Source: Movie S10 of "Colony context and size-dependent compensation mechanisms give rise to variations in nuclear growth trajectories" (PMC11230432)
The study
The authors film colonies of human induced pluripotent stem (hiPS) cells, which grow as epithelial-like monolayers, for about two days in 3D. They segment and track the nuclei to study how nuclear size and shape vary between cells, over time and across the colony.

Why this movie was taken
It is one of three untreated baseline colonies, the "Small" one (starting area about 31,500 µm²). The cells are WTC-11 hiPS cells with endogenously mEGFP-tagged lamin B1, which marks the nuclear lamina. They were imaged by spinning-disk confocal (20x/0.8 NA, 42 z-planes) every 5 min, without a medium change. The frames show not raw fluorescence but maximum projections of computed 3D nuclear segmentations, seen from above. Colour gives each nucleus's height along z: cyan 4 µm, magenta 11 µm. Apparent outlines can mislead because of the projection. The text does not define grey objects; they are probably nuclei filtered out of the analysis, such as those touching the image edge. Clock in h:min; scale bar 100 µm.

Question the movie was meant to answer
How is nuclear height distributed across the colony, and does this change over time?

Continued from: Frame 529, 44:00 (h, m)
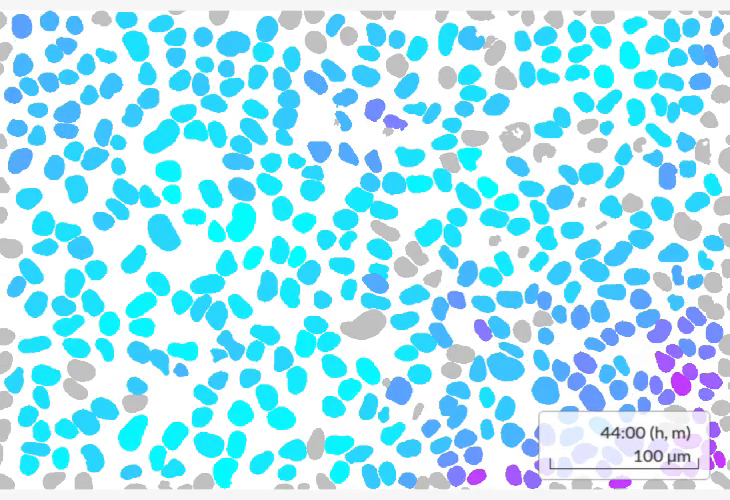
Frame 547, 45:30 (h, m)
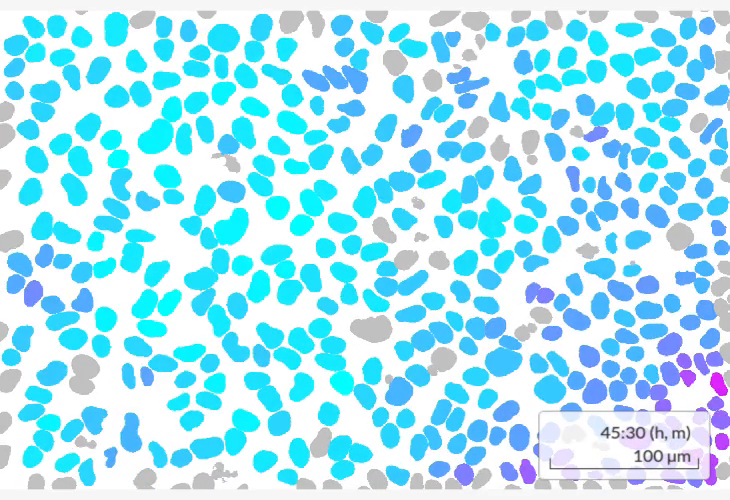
The colony's divisions keep turning over, and sister pairs confirm themselves: both fragment pairs seen toward the cleft at 44:00 had become small, smooth nuclei by 44:15. Nearby, a nucleus taller than its neighbours at 44:00 was fragmented by 44:15 and left a gap by 44:30. Two fragments near that gap at 44:45, followed by small nuclei from 45:00, probably mark its daughters. In the low centre, a broad, raised nucleus was excluded and misshapen by 44:30, then gone. This fits rounding before lamina breakdown, though its daughters are not clear.

The hole-riddled nucleus vanished by 44:05 and left a gap that stayed open for about an hour. At 45:10 two ragged objects, roughly 30 µm apart, appeared at its borders; one became a small, low nucleus by 45:15, while the other stayed misshapen and excluded. In the raw lamin B1 fluorescence of this field, dispersed signal fills the gap throughout and splits in two around 45:00. A slow mitosis with imperfect reassembly in one daughter therefore fits better than death.

The low zone now reaches into the flank opposite the cleft, where upper nuclei flattened and broadened, probably through spreading. The side nearer the cleft gained intermediate-height, often narrow nuclei, suggesting renewed crowding by daughters. The tallest cleft nuclei persist, making the height pattern increasingly lopsided.

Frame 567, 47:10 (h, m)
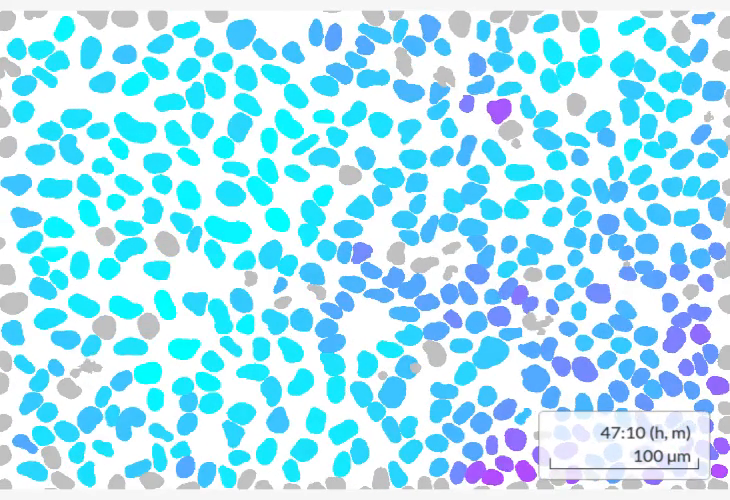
The colony is still cycling cell by cell, and even its large outlier has now probably entered mitosis. This excluded nucleus, probably the survivor of the long-lived central pair, was intact until 46:45, ragged at 46:50 and reduced to a small fragment by 46:55. A broad gap ringed by low-to-intermediate nuclei remains at 47:10. In the raw lamin B1 fluorescence of this field, dispersed signal forms a ring in that gap, as expected after lamina breakdown; there are no clear daughters yet.

In the low centre, fragments at 46:20 left a gap, and separated fragments from 46:55 are probably reassembling daughters. At the upper edge, a ragged nucleus of about 9 µm at 46:35 was gone by 46:40, which may be another breakdown. Its neighbour read about 11 µm at 46:20 and 46:45 but 6–7 µm in between and afterwards, and it stayed intact, so those peaks are probably overlap or segmentation errors rather than mitotic rounding.

The tallest cleft nuclei dropped below 11 µm, but tall nuclei multiplied farther along that boundary, and the interior beside them gained height. Crowding is therefore probably spreading rather than simply easing. The opposite flank's small raised patch faded.

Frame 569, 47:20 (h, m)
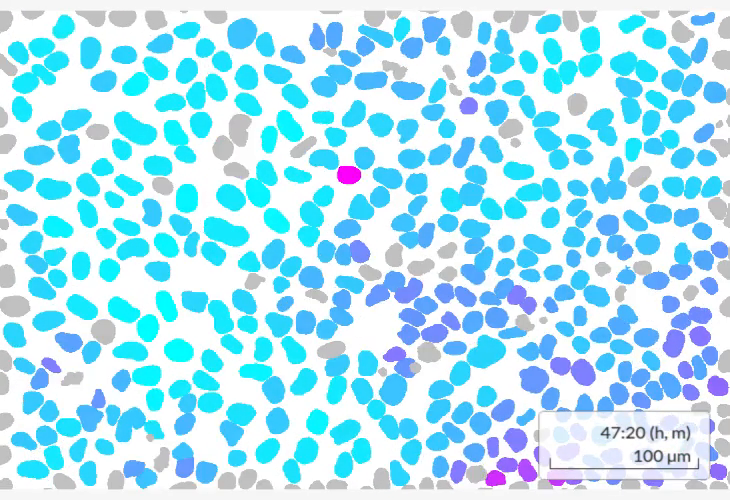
The colony's height pattern is essentially unchanged over these 10 minutes. It is lopsided: nuclei are lowest, near 5 µm, on the side away from the cleft, rise to about 6 µm through the middle, and are tallest along the cleft boundary, where the few highest read roughly 9–10 µm.

Several smooth, intact nuclei in the low zone and upper interior switch between included and excluded without changing shape. Exclusion alone is therefore weak evidence of mitotic entry; fragmentation followed by loss and paired return is stronger. Height alone can mislead too. One nucleus in the upper-middle interior is included from 47:15 at about 11 µm, well above its neighbours, yet the same nucleus read about 5 µm at 47:00. A doubling of height within minutes at constant outline is more likely overlap with a rounded cell or debris above it than rounding for mitosis. Farther toward the cleft side, a tall nucleus fell to near its neighbours' height without breaking down, so its height was not a prelude to division here.

The broad central gap left by the outlier remains without clear daughters, although in the raw lamin B1 fluorescence its dispersed signal has spread from a ring into separate patches by 47:20. That fits a division still in progress, but its fate is not settled.

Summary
Human iPS cells in this sheet adjust nuclear height as their packing changes. Spreading probably flattens nuclei and crowding makes them taller, while growth and mitosis add cell-by-cell variation. At 00:00 the colony was a compact island with a flat rim and a tall interior. Interior height stayed near 9.5–10 µm for about three hours, fell to about 8.6 µm by 04:30 as gaps filled with smaller nuclei, partly recovered to about 9.1 µm by 08:00, then declined from 12:00 as the core loosened. From about 18:00 the colony joined cells entering from beyond view, probably a neighbouring colony, leaving a cleft that later closed. By 30:00 the visible centre was broadly low, and by 34:20 the flanks were taller. Later, most of the view flattened, but tall nuclei persisted along the cleft boundary, and by 47:20 intermediate heights extended inward from it. Divisions continued in staggered fashion: lamina-defined nuclei fragmented, disappeared and, in the clearest cases, returned as small pairs within about half an hour.

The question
Nuclear height is patterned across the colony, and the pattern changes. It begins lowest at the rim and highest inside (00:00). The gradient becomes shallow by 24:00 and partly inverts by 30:00, with a low centre and taller flanks; the visible centre falls from about 7 µm at 24:00 to 4.6 µm at 38:00. By 41:00–42:30 most visible nuclei are low, with tall ones mainly near the cleft; 47:20 is lopsided rather than cleanly inverted, lowest on the side away from the cleft. The study's Large colony already shows a low centre and a taller belt near its edge at its first frame, so the inverted pattern probably follows colony size or age rather than time in the movie. The movie answers clearly for early patterning and visible flattening, but only partly for the whole colony. After about 18:00 the colony outgrows the field and joins other cells, so true edge and centre become uncertain. Filtered nuclei, the colour range and brief false jumps to 11 µm limit finer comparisons, and the crowding mechanism is inferred.

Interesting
1. Interior nuclei fell by over 1 µm between 03:00 and 04:30, then regained only about half of it by 08:00. Colony-wide packing or loosely coordinated mitoses could drive this. Confidence is high for the fall and partial recovery, low for coordination. Test by correlating tracked height with local density and cycle phase, using a FUCCI reporter and replicate colonies.

2. Tall nuclei stayed near the closing cleft while most others flattened. Converging cells may compress one another where colonies meet. Confidence is moderate for the association, low for mechanical cause. Test with patterned colonies that do or do not merge, membrane imaging, traction or stress mapping, and laser cuts to relieve compression.

3. Nuclei tend to rise slightly in the last 10 minutes or so before fragmenting, by about 0.3 µm on average and by 1.5–2 µm in clear cases at 36:35, 37:45 and 38:15. Mitotic rounding may raise them before lamina breakdown. Height alone does not predict division: a nucleus wedged between dividing neighbours rose and relaxed at 41:10–41:20, and some readings of 11 µm were single-frame jumps. Confidence is moderate. Test by aligning many raw-fluorescence tracks to lamina breakdown with DNA and membrane markers, then comparing cells with reduced cortical contractility.

